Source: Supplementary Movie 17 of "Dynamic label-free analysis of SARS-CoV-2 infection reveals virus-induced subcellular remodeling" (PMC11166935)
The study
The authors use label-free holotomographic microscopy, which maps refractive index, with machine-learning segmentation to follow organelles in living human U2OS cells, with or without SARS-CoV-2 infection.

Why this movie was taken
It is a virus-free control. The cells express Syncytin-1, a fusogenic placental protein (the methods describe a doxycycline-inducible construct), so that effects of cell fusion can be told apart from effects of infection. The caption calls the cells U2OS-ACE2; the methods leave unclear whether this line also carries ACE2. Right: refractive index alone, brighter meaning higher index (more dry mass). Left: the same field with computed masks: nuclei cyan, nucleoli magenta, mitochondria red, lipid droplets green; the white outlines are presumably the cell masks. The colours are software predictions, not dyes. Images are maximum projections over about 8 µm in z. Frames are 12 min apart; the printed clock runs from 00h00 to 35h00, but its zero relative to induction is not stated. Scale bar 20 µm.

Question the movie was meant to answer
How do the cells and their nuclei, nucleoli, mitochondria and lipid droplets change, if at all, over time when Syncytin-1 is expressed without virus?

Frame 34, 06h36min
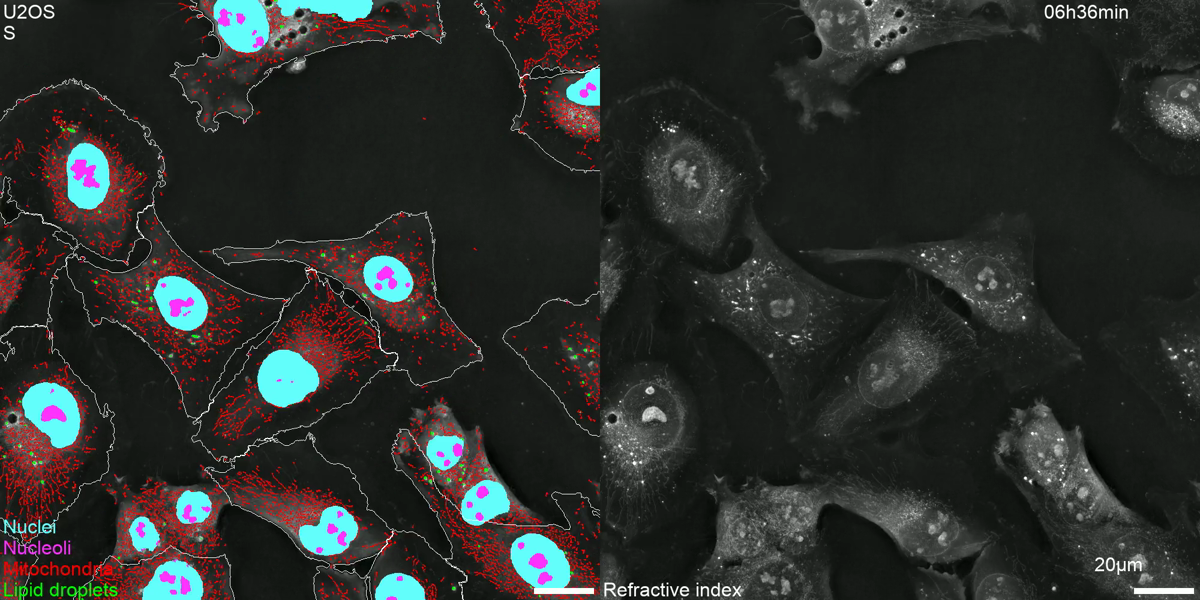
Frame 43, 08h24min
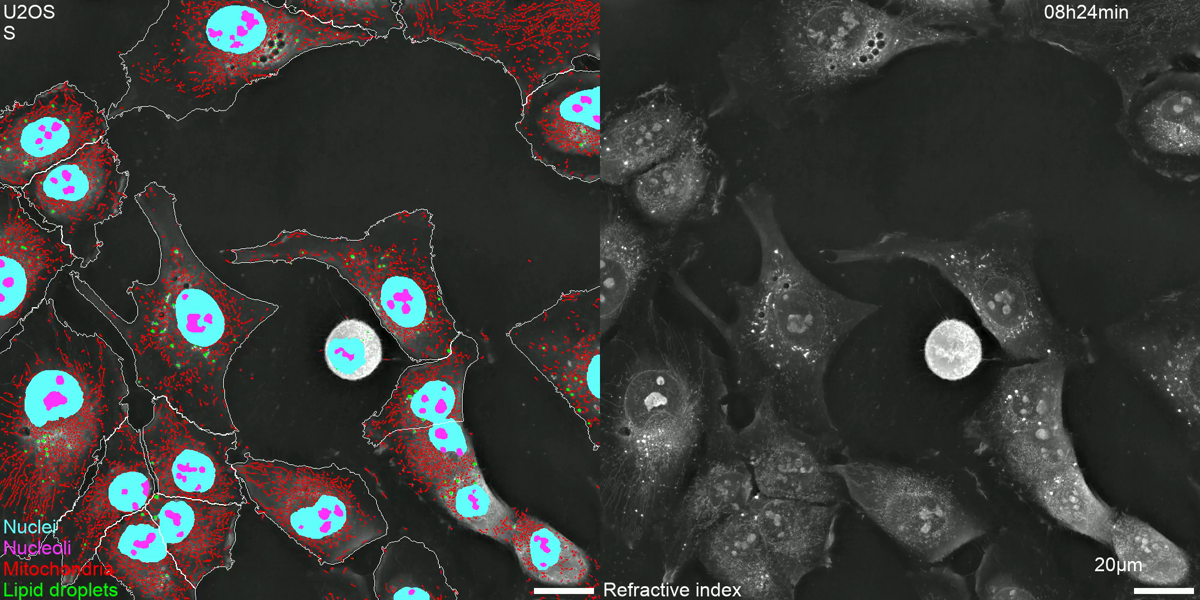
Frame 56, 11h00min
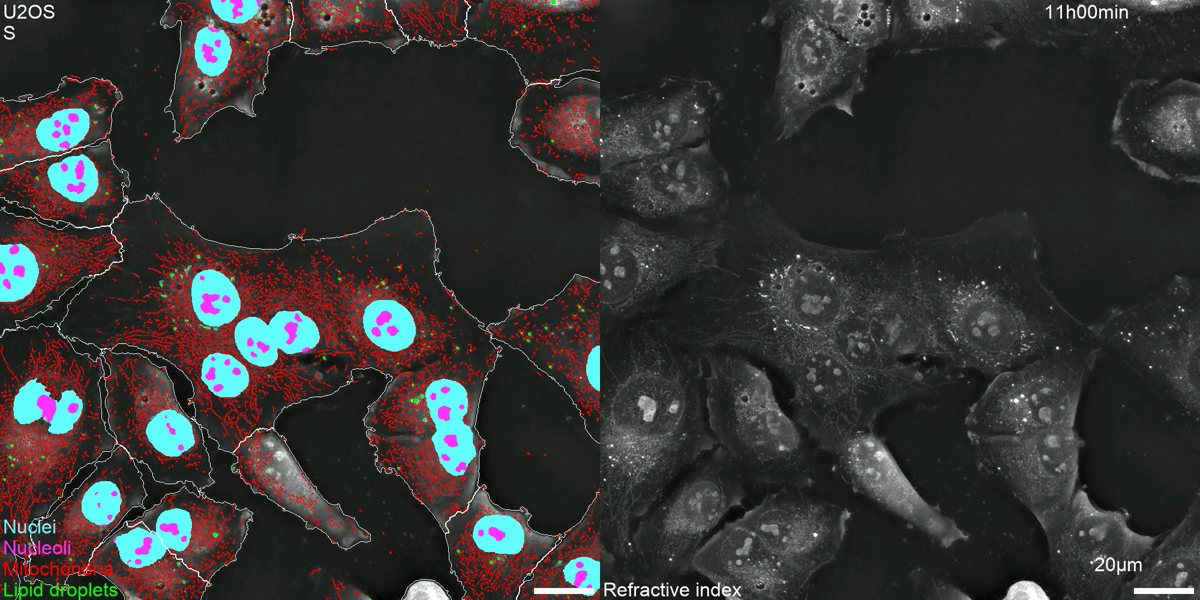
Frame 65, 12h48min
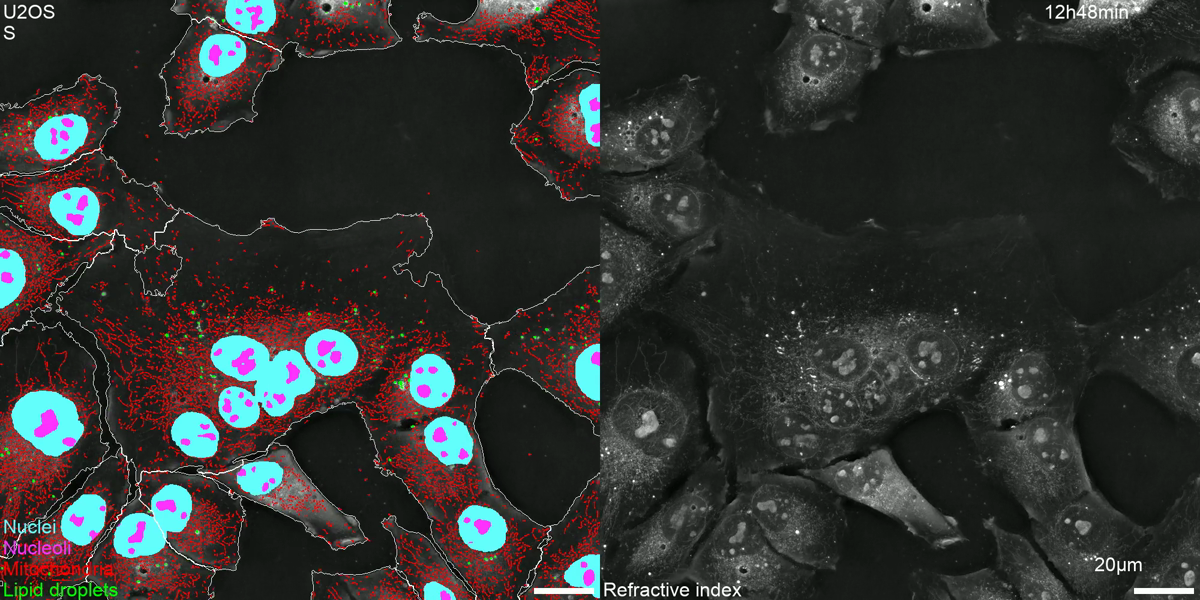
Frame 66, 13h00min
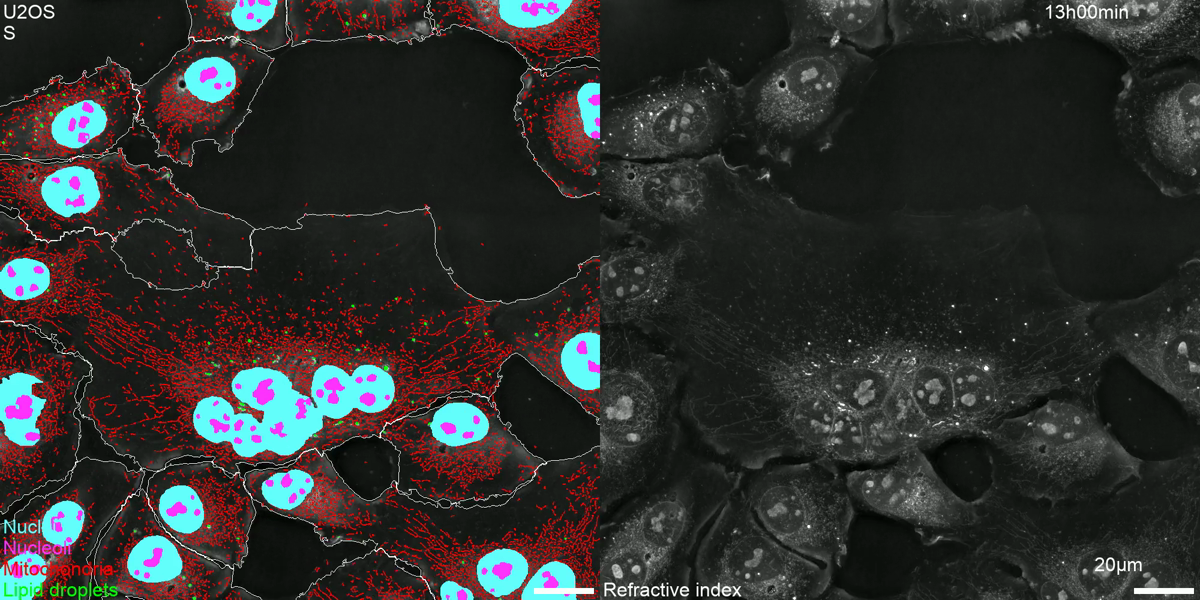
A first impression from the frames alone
Possible sister-matched test of cell-cycle arrest: the unfused sister appears to divide again while the fused one does not. Seen: the notes record one division near 05h24, then split fates at 12h48-13h00. The mononucleate cell between the two syncytia, probably the lower sister, rounds at 21h36 and is a doublet at 22h00. No nucleus in the syncytium visibly enters mitosis by 35h00, almost 30 h after that birth. Inference: if lineage holds, sisters of the same age differ after fusion, which is stronger than comparing unrelated cells. Identity is uncertain across the jump at frames 65-66 and around 21h-22h, when the rounded cell lies well to one side of its earlier nuclear position and another nucleus is at the right edge.

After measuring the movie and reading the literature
Unfused sister divides again; fused sister does not
In one pair of sister cells born together, the one that stayed single divided again 16.6 hours later, while the other's nucleus joined a giant fused cell in which no dividing nucleus was seen through the end of the movie, 29.6 hours after birth.

First, what could not be tested: arrest needs DNA content, EdU or p21, and causation needs many sister pairs. Neither is available. What exists is one pair.

The question is whether fusion takes a nucleus out of the division cycle. The mother divides at 05h24. Her daughters stay together for seven hours with recognisable nucleoli. Around 12h36-13h00 the border between the upper daughter and the large syncytium disappears and her nucleus joins the cluster, while the lower daughter stays in a separate cell. The abrupt change there is biological, since the field does not shift. The lower daughter is then followed to rounding at 21h36 and a doublet at 22h00. Her apparent sideways jump is retraction to her own left tip: the old footprint is empty, and the nucleus at the right edge is a different cell. Her cycle lasted 16.6 h.

The fused sister was not seen to divide by 35h00, 29.6 h after birth. Per-frame crops and hourly views show interphase nuclei, although her identity is weak late. Nucleoli vanish in mitosis: in the lower sister the nucleolar fraction drops from 0.110 to 0.002 and then 0. In the largest syncytium it never falls below 0.099 in this movie, 0.115 in Movie 18 or 0.125 in Movie 19, over 307 frames. So synchronous mitosis is absent in 3 of 3 Syncytin-1 movies. A single dividing nucleus among about fourteen would be lost in the noise of that measure.

One other tracked unfused cell divided after about 23.8 h. Thus both measured unfused cycles are shorter than 29.6 h, but two cycles do not define a distribution.

Nuclear areas of the sisters were close before fusion and diverged after it, the unfused nucleus growing. This is weak: the unfused cell's nucleus jumped in area at the rearrangement itself, the fused nucleus is cut by its neighbours, and its last two values rise.

So the split fate is real for this pair, and a failure or delay of mitosis after fusion is the best reading. Arrest, cause and mechanism are inferred.

The source paper does not discuss division in these syncytia in the text passages, Figs 1, 3 and 4, or supplements I checked; the image of Fig. 6 could not be shown. The biology is expected: Syncytin-1 fusion is reported to trigger senescence (citing Chuprin 2013), and spike syncytia are senescent. What is left as new is a single live, sister-matched, label-free example.

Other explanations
1) Delay or resynchronisation in shared cytoplasm, with mitosis after 35 h: fits every frame and is not separable from arrest here. 2) Chance spread of cycle length between sisters: possible with n = 1 and only two unfused cycles (16.6, 23.8 h), about 10%. 3) Syncytin-1 level or cell health rather than fusion: not tested; the sister that stayed single may express less, about 10%. 4) Single-nucleus mitosis missed by crowding: about 5%; per-frame crops and hourly views argue against, the ratio test cannot exclude it. 5) Wrong lineage: about 3%; raw borders, nucleolar patterns and vacated footprint argue against. 6) DNA replication without mitosis: cannot tell without a DNA readout.

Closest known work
Nearest paper opened: PMC6745498 (passages). It states, citing Chuprin et al. 2013, that ERVWE1 (Syncytin-1) fusion triggers senescence in several culture systems and in placenta, with p53/p21 and p16/pRb activation, and it reports lowered cell-cycle and mitosis genes in cultured syncytiotrophoblast. Same fusogen and direction; it uses markers and populations. Chuprin 2013 was not opened. PMC11326701 (passages): SARS-CoV-2 spike syncytia without infection are senescent (SA-beta-gal at 72 h); different fusogen and later time. PMC11166935 (source): no cell-cycle analysis of the syncytia found. Left as new: one live, label-free sister pair followed from birth; six searches showed no such test in titles and openings.

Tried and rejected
Splice or drift at 65-66: rejected. Right-edge nucleus as the true sister: rejected. Second sister pair: not completed; the 07h12 pair has one divider at 31h00 but its sister leaves the field, and the 09h00 pair has one member fused about 10h30 while the other seems to join another syncytium around 16h30. Denser montages every 24 min were made but could not be displayed, so they count for nothing. First positive control in a check used misplaced boxes for 109-111; repeated correctly in a check. Watershed areas after nuclei touch: invalid from about frame 95. A Poisson test on nucleus-hours was not used because nuclei in one cytoplasm are not independent. Mock Movie 1 went only through the rounding detector with a cut printout, so there is no control division rate.

